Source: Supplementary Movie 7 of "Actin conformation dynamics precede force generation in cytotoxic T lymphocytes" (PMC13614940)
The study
The authors express two fluorescent actin-binding probes, eGFP-utrnWT and mApple-utrnLAM, in primary mouse cytotoxic T lymphocytes (OTI CTLs). They use traction force microscopy to compare actin filament conformation with the forces cells exert during migration and immune synapse formation.

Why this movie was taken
It is the force reconstruction that goes with Supplementary Movie 6, in which one probe-expressing CTL forms an artificial synapse on a soft polyacrylamide gel (2.17 kPa) coated with anti-CD3ε, which activates the T cell. Far-red 0.2 µm beads in the gel were tracked and their displacement converted to traction. There is a single panel: a computed map, not a fluorescence image, so neither the cell nor its actin is shown. Colour gives traction magnitude in pascals (dark blue low, dark red high; bar labelled 1 to 9); direction is not shown. The image is 35 µm wide. Frames are 10 s apart (80 frames, about 13 min); no clock is printed, and the moment of contact is not marked.

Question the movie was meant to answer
Does the cell exert traction on the gel during synapse formation, and if so, where, how strongly and with what timing?

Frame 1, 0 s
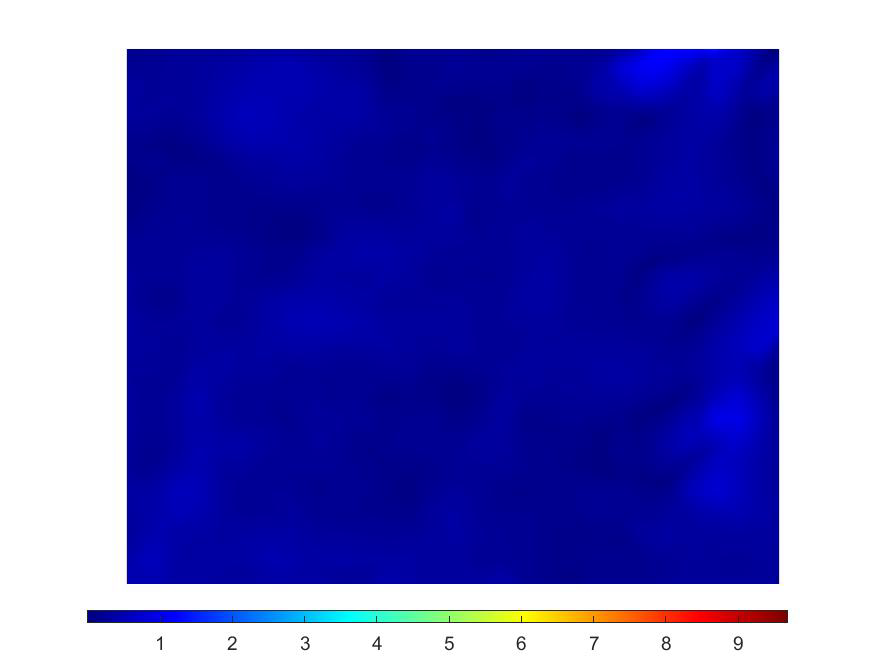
The system is a killer T cell meeting a surface that mimics a target: a CTL on a soft gel (2.17 kPa) carrying anti-CD3ε, which engages the T cell receptor complex and triggers signalling without a real target cell. In other work on T cells, this signalling drives Arp2/3-dependent actin polymerisation at the rim, so the cell spreads. Actin then flows inward, and myosin II arcs help to contract it (PMC4779853). Where that network is coupled to the surface through engaged receptors, the flow drags on the gel, and such forces are thought to support receptor triggering and killing. The beads report that drag, so the map shows only what the cell transmits to the gel, not its actin or its outline.

At the start, the gel is essentially unloaded: traction is well below 1 Pa across nearly all of the field, with no ring or focus the size of a T cell contact. The CTL has probably not yet landed, because the paired actin recording of this cell (Supplementary Movie 6) shows only diffuse, out-of-focus signal at the gel surface. The few patches reaching roughly 1 Pa lie near the margins. The strongest sits over a hazy cluster of beads with no cell on it, so it is probably a tracking error. This frame sets the baseline for any later force.

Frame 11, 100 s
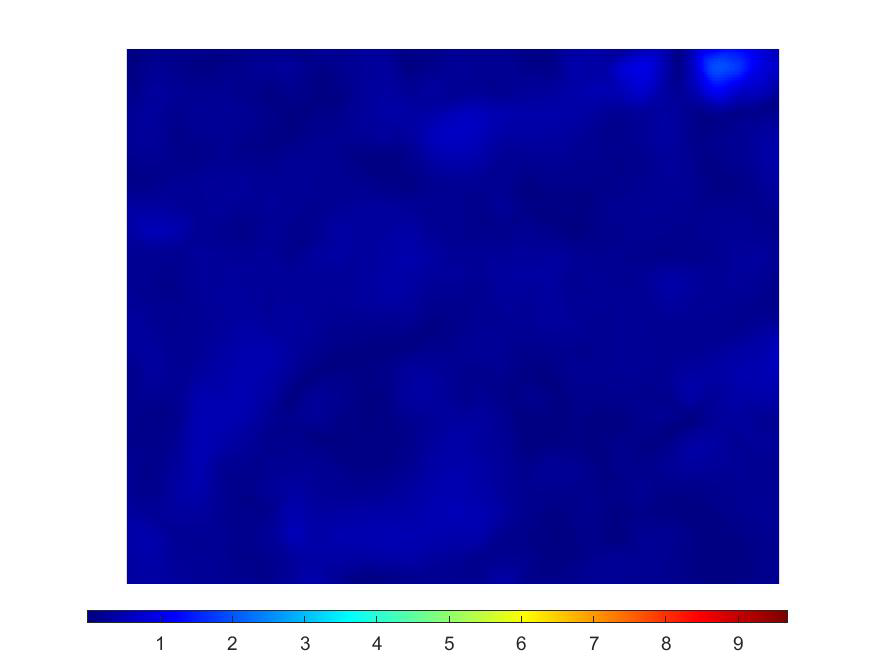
The CTL lands and starts to spread, yet it puts no measurable load on the gel. In the paired actin recording a compact actin spot appears at 40 to 50 s, and by 100 s it has opened into an actin ring about 11 µm across. Over the same time the traction beneath that ring stays near 0.2 Pa, no higher than outside it, and the faint patches change place from frame to frame. Early spreading therefore needs little grip on the gel: rim polymerisation can probably push the edge outward before engaged receptors couple actin flow firmly to anti-CD3ε. A force below what the beads resolve remains possible.

The strongest signal, about 2 Pa, recurs in one corner of the field. It waxes and wanes over the hazy bead cluster, with no cell there, so it is best read as tracking error and not credited to this CTL.

At 20 s the map is almost blank, probably because the reference bead positions came from then. That moment precedes the compact actin contact, so little cell force should have been subtracted from the baseline.

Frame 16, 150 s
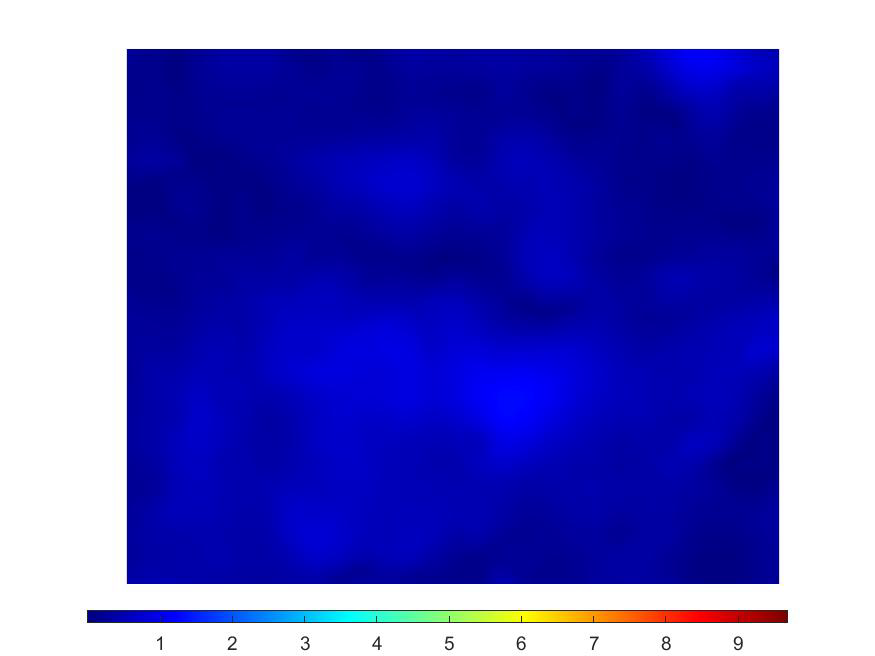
The CTL, already spread to an actin ring about 14 µm across in the paired recording, may now be starting to load the gel, but the evidence is thin. Until 130 s traction under the cell stays at background. By 150 s a focus of about 1.3 Pa lies beneath the rim within a broader zone of weaker traction, and the average load under the actin footprint reaches about 0.5 Pa against 0.3 Pa outside it. This is not first adhesion, since the cell has been spreading for over a minute. It could be the first coupling of actin flow to receptors engaged on anti-CD3ε. However, the patches shift between 140 and 150 s, no ring has formed, and a patch nearly as strong arose away from the actin contact at 60 s. Persistence or growth would favour a real pull.

The corner signal jumps to about 3.5 Pa at 120 s and collapses within 10 s, as the whole bead image brightens and then recovers. Such a one-frame spike, away from the cell, points to tracking error from a focus shift.

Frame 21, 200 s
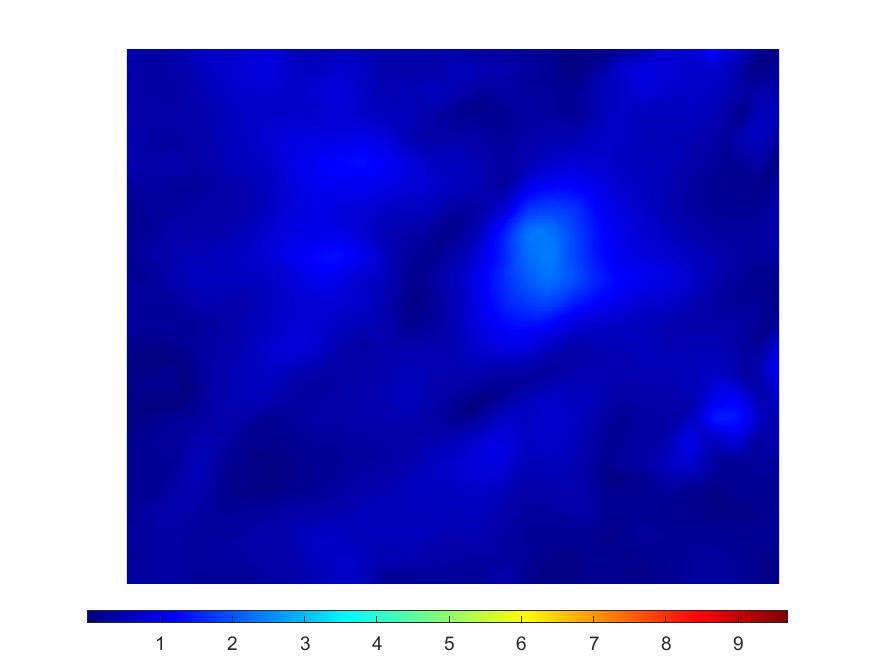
The CTL has now begun to pull on the gel at one part of its rim. A focus barely above background at 160 s climbs to nearly 2 Pa by 170 s and about 2.4 Pa by 180 s, dips at 190 s and recovers by 200 s. It holds its place, about 4 µm across, where the actin edge of the paired recording is slightly indented. The corner signal also spikes at 160 and 180 s but is weak at 200 s, when the focus is strong, so border error does not explain it.

The cell touched down nearly two minutes earlier, so this rise within about 20 s probably marks receptors starting to couple actin flow to anti-CD3ε, not contact itself. Beads at this site move toward the cell centre by nearly 0.1 µm, which makes it an inward pull. The dip may be brief slippage, or noise. An adherent cell's tractions should balance, yet only weak, shifting patches of about 1 Pa lie elsewhere, so the counter-pull may be spread below detection.

The focus flagged at 150 s lay about 7 µm away and vanished. It was beneath the cell, so it could have been a brief tug, but noise cannot be excluded.

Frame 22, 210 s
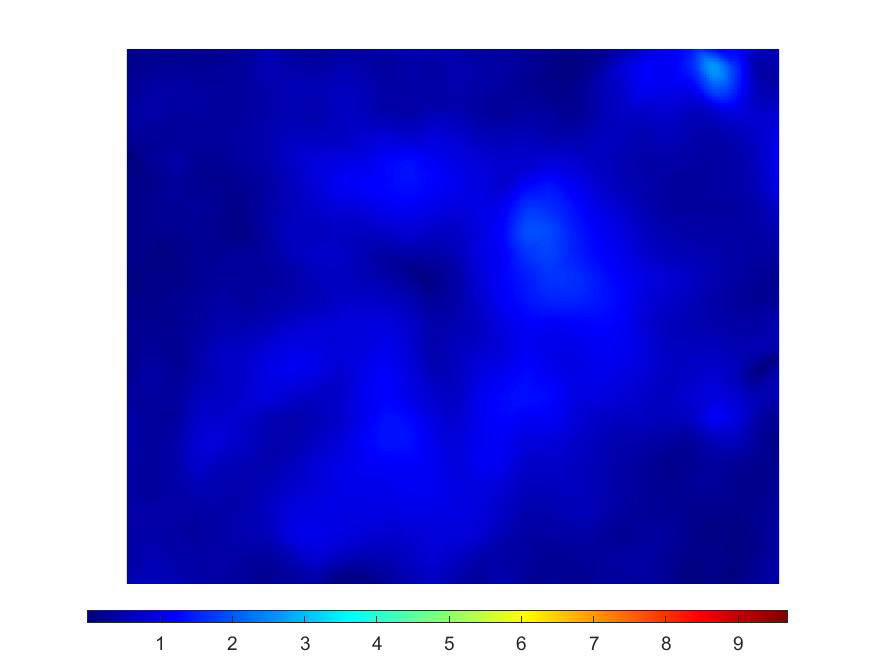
The CTL still appears to be holding the gel at the patch it engaged around 170 s, but more weakly: the focus slips from about 2.4 Pa to just under 2 Pa and lengthens slightly without leaving its place. That dip is no larger than the one at 190 s, so it fits fluctuating coupling between actin flow and engaged receptors, or noise, rather than release.

Weak traction of 1 to 1.4 Pa now appears in several other patches. With the main focus, these loosely surround a low-traction area, spanning roughly 11 µm, and they fall within the actin footprint of the paired recording, which is about 16 µm across. This could be the missing counter-pull, since inward drag from opposite sides of a contact would leave little net force in the middle. Average load beneath the cell has risen to about 0.8 Pa while the gel outside stays near 0.45 Pa, which supports it. However, each patch barely exceeds earlier background and most were absent 10 s ago, so a ring should not be claimed unless they persist. The corner signal also returns, to about 2.5 Pa, but lies away from the cell.

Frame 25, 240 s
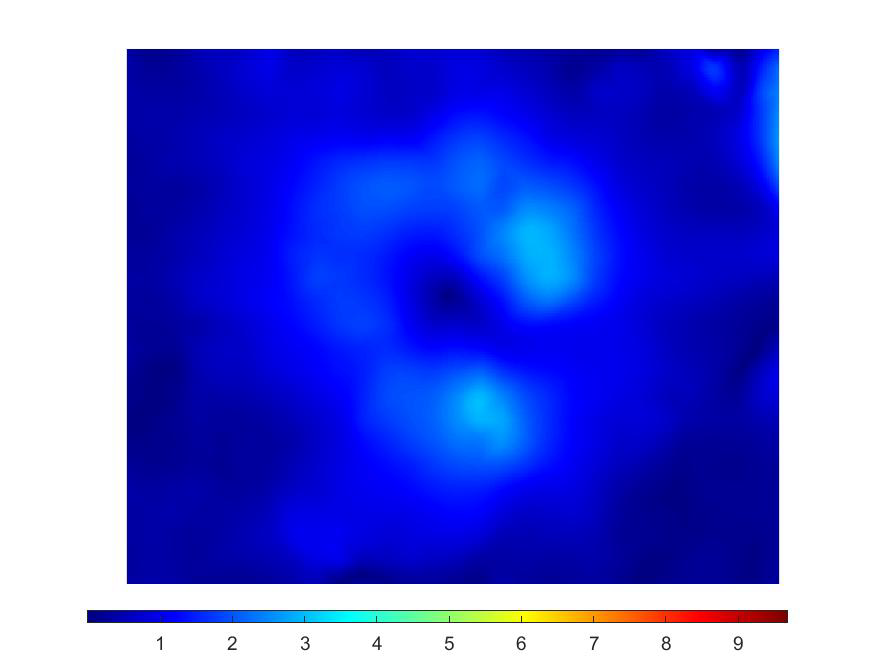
The CTL is now loading the gel all around its contact, so I read this as a synapse pulling on the surface rather than one adherent patch. Engagement spreads in steps. At 220 s the first focus recovers to about 2.7 Pa while weaker patches strengthen across from it. By 230 s these merge into an arc near 2 Pa, and a second strong focus appears. By 240 s both foci reach about 3 Pa, and the arc joins the newer one, leaving a weak gap between the two foci.

The load peaks in a ring about 9 to 10 µm across around a stable, nearly force-free centre, mostly inside the actin rim of the paired recording, whose footprint is about 17 µm wide. That is what centripetal actin flow, gripped by receptors on anti-CD3ε behind the edge, would produce, as opposing drags cancel in the middle. The beads agree: although the map omits direction, they shift inward on all sides, so outward pushing is unlikely to dominate. The unevenness probably reflects local differences in coupling.

The 210 s low-traction centre persisted, so that faint ring was probably partly real.

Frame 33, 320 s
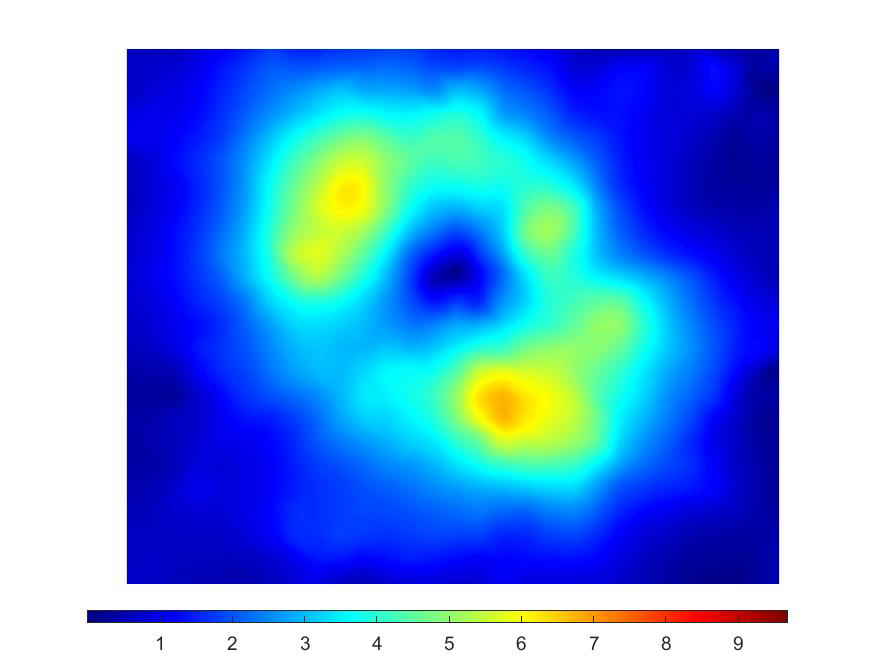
The CTL is now pulling much harder all around its synapse. Peak traction more than doubles in 80 s, from about 3 to nearly 7 Pa, as more of the periphery takes load. The second focus, which appeared at 230 s, strengthens to about 4 Pa by 250 s and stays anchored, becoming the strongest. By 270 s the opposite side matches it, and traction begins bridging the gap between the two original foci. The almost force-free centre persists throughout, as expected for opposing inward drags, and signals at the border stay weak by comparison.

Individual sites do not climb together. The first focus, engaged since 170 s, weakens by 280 s, surges to about 6 Pa at 310 s and falls again as another appears farther out. This suggests a durable ring with local coupling that grips and slips. The loaded zone also widens, the strongest opposing foci now lying about 12 µm apart. The cell is indeed still spreading: its actin footprint in the paired recording grows from about 225 to 280 µm². Growing myosin II contraction, denser receptor engagement or both could raise the force; this map cannot distinguish them.

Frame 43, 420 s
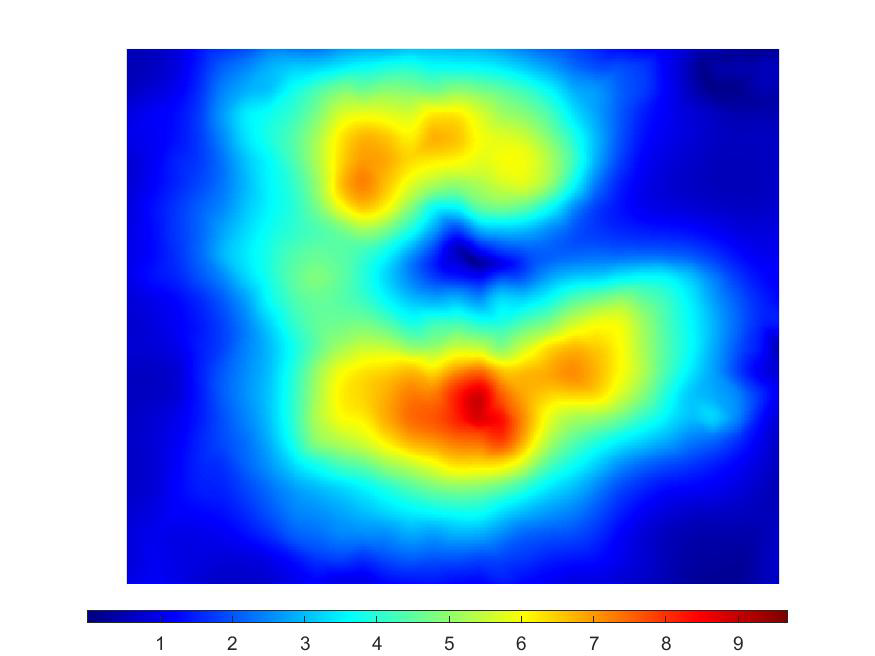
The CTL keeps strengthening its pull but now concentrates it in two opposing arcs, so the synapse is contracting more along one axis than evenly around its rim. A flank that carried about 5 Pa at 320 s falls to about 3 Pa by 340 s and stays there or lower. The opposite flank still links the arcs at about 5 to 6 Pa. The ring I called durable has thus opened into a C. In the paired recording the actin edge is indented at that weakened flank, leaving a notch between two lobes. Local edge withdrawal probably contributes, though receptors there may also have lost grip on the actin flow.

Force does not climb smoothly. One arc drops from about 7.5 to below 6 Pa between 350 and 370 s while the other holds near 6 Pa, suggesting local slippage. Both then strengthen, to about 9 and 7 Pa by 420 s. This shared rise probably reflects myosin II contraction across a connected network, though better coupling could contribute. The opposing peaks stay about 11 to 12 µm apart and the actin footprint levels off near 280 to 290 µm², so force keeps growing after spreading has stopped.

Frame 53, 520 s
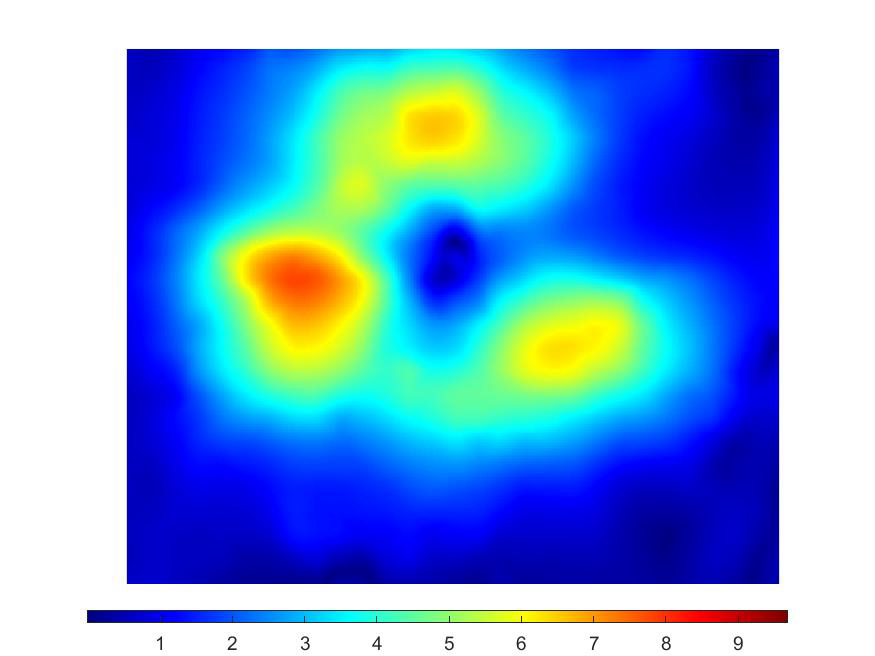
The CTL is redistributing its load and no longer adding to it, so the synapse now pulls through three separate sites instead of two opposing arcs. The arc that peaked near 9 Pa at 420 s loses its strongest focus, falling to about 4 to 5 Pa there by 520 s while one end keeps a grip of about 6.5 Pa. The flank linking the arcs takes over, rising from about 5 Pa to nearly 7 by 450 s and over 8 by 500 s. The third site passes 9 Pa at 470 to 490 s, then drops below 7 within 10 s as that flank strengthens. The exchange is not quite even: average traction over the field crests near 430 s and is almost a fifth lower by 520 s.

This exchange fits one connected actomyosin network: when receptors slip at one anchor, tension probably shifts to others. The foci, 9 to 12 µm apart, still surround a force-free centre, as inward pulling would require, and the open flank stays between 2 and 3 Pa. Load has withdrawn about 3.5 µm on the weakened side, but the actin edge of the paired recording retreats only about 2 µm there, so loss of coupling probably adds to edge retraction. The single contraction axis I proposed at 420 s was therefore transient.

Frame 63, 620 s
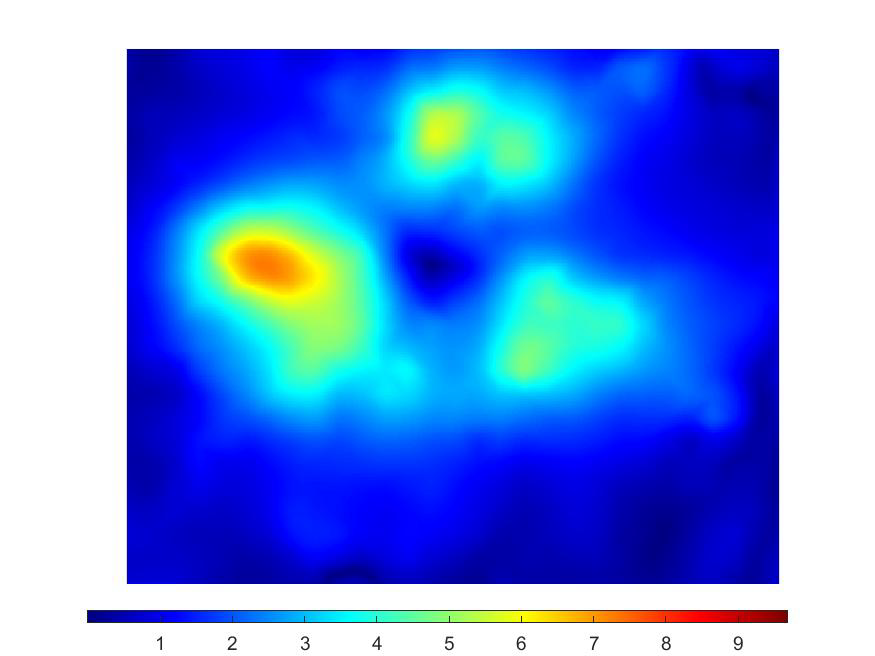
The CTL is relaxing its synapse without letting go: total load on the gel falls by about a quarter, while the three pulling sites stay put around the same nearly force-free centre. At first the sites still trade load. One reaches over 8 Pa at 540 s, drops at 550 s, then jumps to about 9.6 Pa at 560 s, the highest local traction so far, as the flank weakens. From about 570 s all three weaken together, and by 600 s they sit near 5 to 6 Pa, so exchange between anchors no longer explains the drop. A shared decline points to lower myosin II contraction, slower actin flow or widespread loss of receptor grip; this map cannot separate them.

The arcs between sites fade more than the sites themselves, from about 4 to 6 Pa to about 3 Pa, leaving isolated footholds. The contact is also shrinking: in the paired recording the actin footprint contracts by roughly a tenth to a fifth over this interval and its rim breaks into lobes, so retraction probably contributes. Contractility still persists: the flank rebounds to over 7 Pa within 20 s, about 2 µm farther out, while the other sites stay weaker.

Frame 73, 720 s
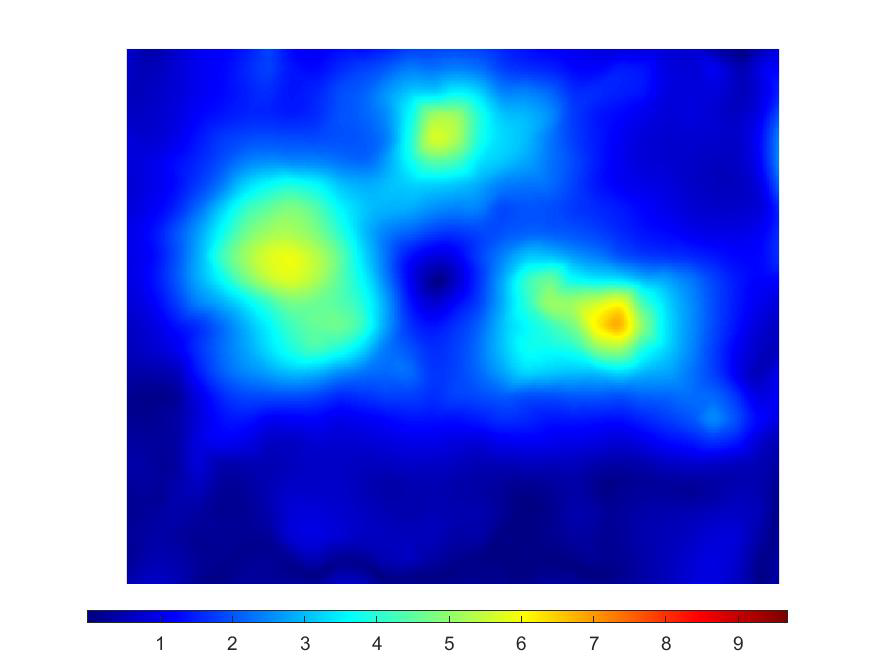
The CTL slows its relaxation and holds a lower pull through three small anchors around the same nearly force-free centre. Two sites stay mostly between 5 and 7 Pa and the third swings from below 4 to nearly 7 Pa, so no site lets go. Average traction over the field still drifts down, by about a tenth. Ongoing actin flow, myosin II contraction or both probably maintain this tension.

The grip is also becoming patchier. One site loses its secondary focus, from nearly 5 to about 3 Pa, and the weak bridge below the centre falls from about 3 to 2 Pa. Coupling there has probably loosened while the main anchors held.

Another site shifts its strongest grip about 4 µm outward by 640 s, as its inner focus fades. The outer spot is not new: it carried 5 to 7 Pa between about 430 and 580 s, so the cell is probably tightening an old anchor again rather than sliding. It softens to about 4 Pa, then strengthens to nearly 7 Pa at 720 s, now about 15 µm from the opposite flank. The footprint is not re-spreading, since the actin area in the paired recording stays nearly constant; tension has returned to a lobe already there.

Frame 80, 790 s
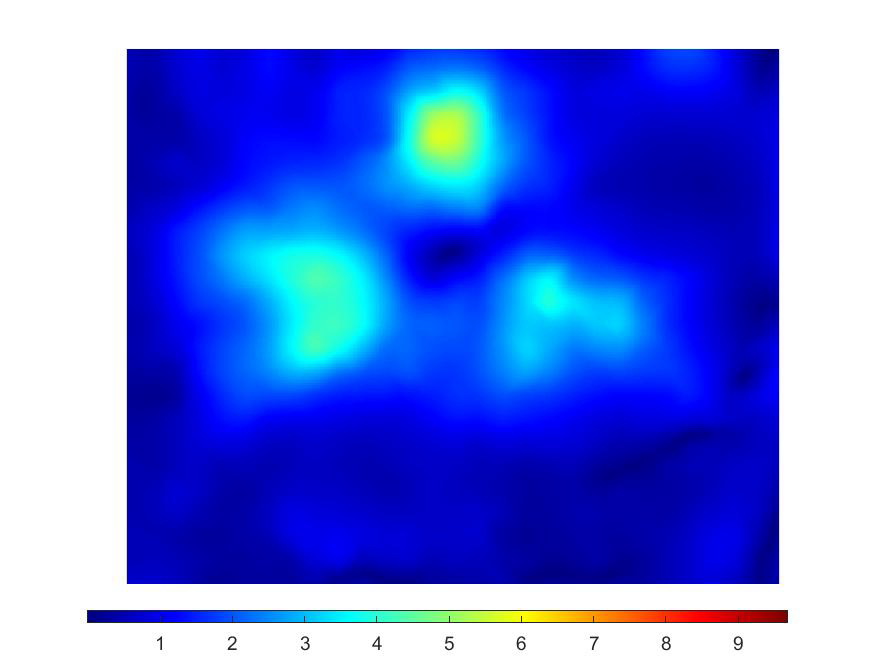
The CTL is relaxing its synapse again, as average traction falls by a further quarter from 720 s. Load first trades between anchors: the outer grip that tightened around 640 s drops from nearly 7 to below 5 Pa by 740 s while the opposite flank rises to about 7 Pa. Both then weaken, to about 3.5 and 4 Pa by 790 s, while the third site holds near 5.5 to 6 Pa. Local loss of receptor grip fits this uneven decline better than a uniform drop in myosin II contraction, though both may contribute.

The remaining peaks on the two weakening sides lie closer in, about 10 to 11 µm apart instead of 15, so the outer footholds are unloading first. The actin footprint in the paired recording stays near 180 µm² and its outer lobes remain spread, so overall retraction does not explain this; slippage or weaker contraction beneath a still-spread cell is more likely.

The movie ends with the CTL still pulling: force became detectable near 170 s, formed a ring by 240 s, was greatest in total near 430 s, reached single-site peaks above 9 Pa up to 560 s, then declined in steps without full release.

